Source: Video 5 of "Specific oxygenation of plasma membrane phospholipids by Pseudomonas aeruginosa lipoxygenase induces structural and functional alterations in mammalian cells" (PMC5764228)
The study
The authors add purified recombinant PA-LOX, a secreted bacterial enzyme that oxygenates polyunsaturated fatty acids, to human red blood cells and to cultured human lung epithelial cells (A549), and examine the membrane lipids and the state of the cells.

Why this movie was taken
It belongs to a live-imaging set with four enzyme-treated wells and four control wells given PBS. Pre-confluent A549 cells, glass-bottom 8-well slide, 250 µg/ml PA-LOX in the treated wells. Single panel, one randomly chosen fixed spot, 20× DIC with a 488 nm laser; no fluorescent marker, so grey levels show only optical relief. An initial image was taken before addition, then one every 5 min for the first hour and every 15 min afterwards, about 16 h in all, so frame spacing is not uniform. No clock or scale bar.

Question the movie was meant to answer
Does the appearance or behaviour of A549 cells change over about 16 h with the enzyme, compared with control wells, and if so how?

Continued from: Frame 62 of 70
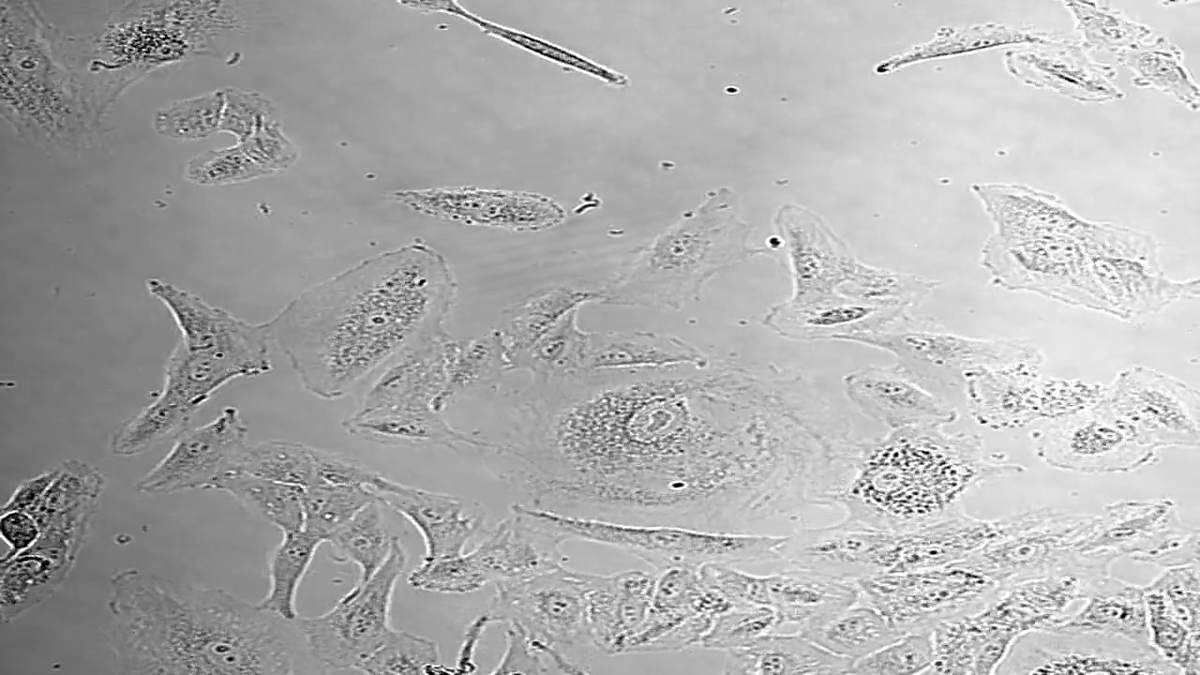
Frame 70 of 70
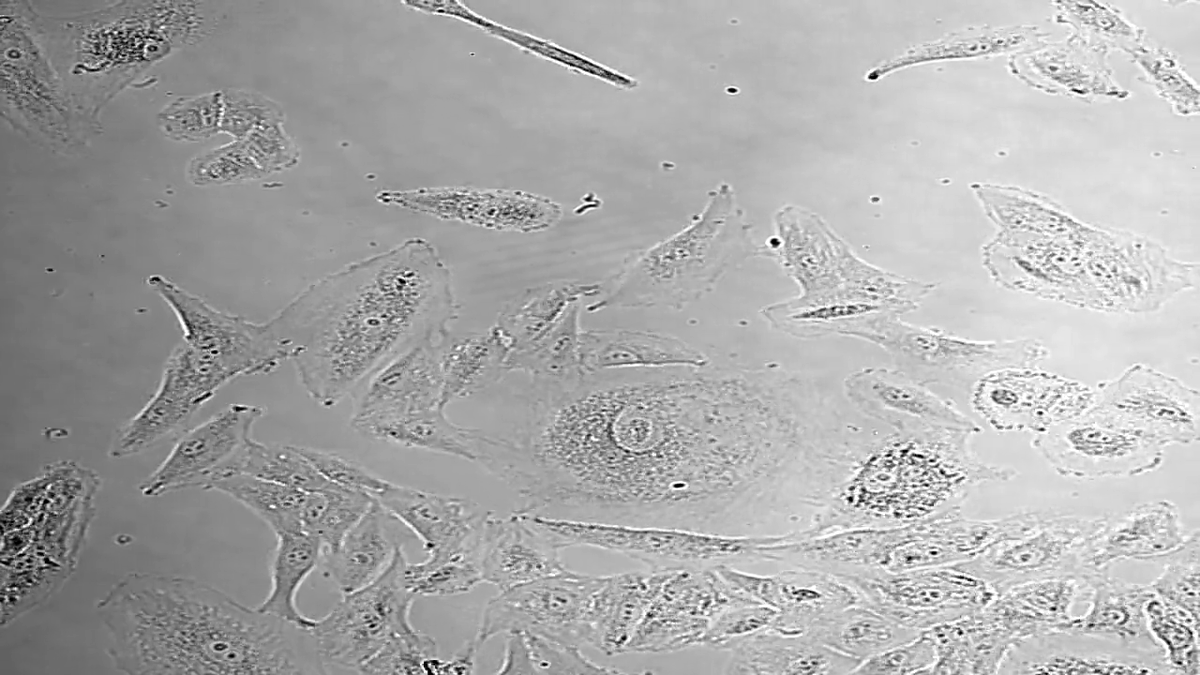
The A549 population ends the movie attached and spread, at about 15 hours if the schedule holds. The far-left rounded cell is cleft, gives way to paired round bodies and then flattens into granular cells, one more division and re-adhesion. Right of the granular cell, the recent daughters rebuild interphase form: their lamellae smooth, a boundary appears between them, and one regains a distinct nucleus with a dark nucleolus. Their granules disperse, many lining the cell margin, so the earlier clustering looks like temporary redistribution after mitosis.

The persistent dark nucleus above them grows longer and thinner while its cell stays spread, which favours mechanical compression over prophase, though slow nuclear damage remains possible. The cell at the giant cell's upper left edge, whose dark nucleus had lightened, keeps some bright vesicle-like spots beside it; mild local stress is possible, but it stays flat. The giant cell's nucleus turns again, and its granules still lie mostly to one side.

If PA-LOX was present, any membrane oxidation did not visibly cause general lysis, detachment or mitotic failure. Effects on division rate, motility or lipids still require control wells and lipid measurements.

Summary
A549 epithelial cells hold to glass through adhesions and a contractile actin cytoskeleton, and depend on an intact plasma membrane rich in phospholipids, some polyunsaturated. PA-LOX can oxygenate such lipids; cells can counter this with peroxide-reducing enzymes and membrane repair, neither visible here. Times assume the stated schedule. In the first hour, edges ruffle and retract while cells stay attached, and one cell divides. By about 2 h (frame 17), two more have split, one left of the giant cell and one at the far left. From 2 to about 15 h, divisions continue in most parts of the field, 24 in all by my count. Cells contract onto tethers, pinch and flatten again, usually in about an hour. The star-shaped cell at 5.5 h (frame 31) looked apoptotic but became spread daughters. At the end (frame 70), cells remain spread and division has filled some gaps. I saw no cell clearly die.

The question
Partly. Within this well, individual A549 cells change shape, move and divide, but the population shows no progressive change that suggests injury. Frames 1 and 70 show similar flat lamellae, granular centres and distinct nuclei, without general blebbing, swelling or detachment. Frames 17, 31 and 53 catch cells in or around division, and later frames show daughters re-spreading. If this is an enzyme-treated well, PA-LOX caused no visible general lysis or block of cytokinesis by about 15 h. In two companion fields that file order makes controls, cells also round, split and re-spread. A third such field holds bulging, nearly immobile cells from its first image, so wells differ for reasons other than the enzyme. Treatment is unlabelled and each well gives one field, so an altered division rate, motility, small membrane leaks or lipid oxidation could be missed.

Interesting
Many cells divide while keeping tails or branched tethers (frames 31 and 53), and daughters re-spread quickly, often along the old axis. In other cells, retraction fibres guide the spindle and keep a memory of interphase shape (PMC7614879). The shape sequence is clear here, the mechanism a guess. Imaging integrin and tubulin, with or without cutting tethers by laser, would test it.

The giant cell never divides, yet its interior turns over. Its granules are denser on one side of the nucleus at first (frame 1) and on the opposite side later (frames 53 and 70), while the nucleus keeps its outline and changes its angle. It may be polyploid or senescent, with motors moving organelles and nucleus together. I am confident of the rearrangement, not the cause. DNA content, senescence markers and lysosome labelling, with dynein inhibition, would help.

One nucleus right of the giant cell turns dark by about 11 h and becomes longer and thinner by frame 70, while its cell stays spread. Another on the giant cell's other side darkens and lightens again without division. Compression by actin or neighbours seems likelier than dying, with moderate to low confidence. DNA and lamin imaging, myosin inhibition and a caspase reporter could separate these.

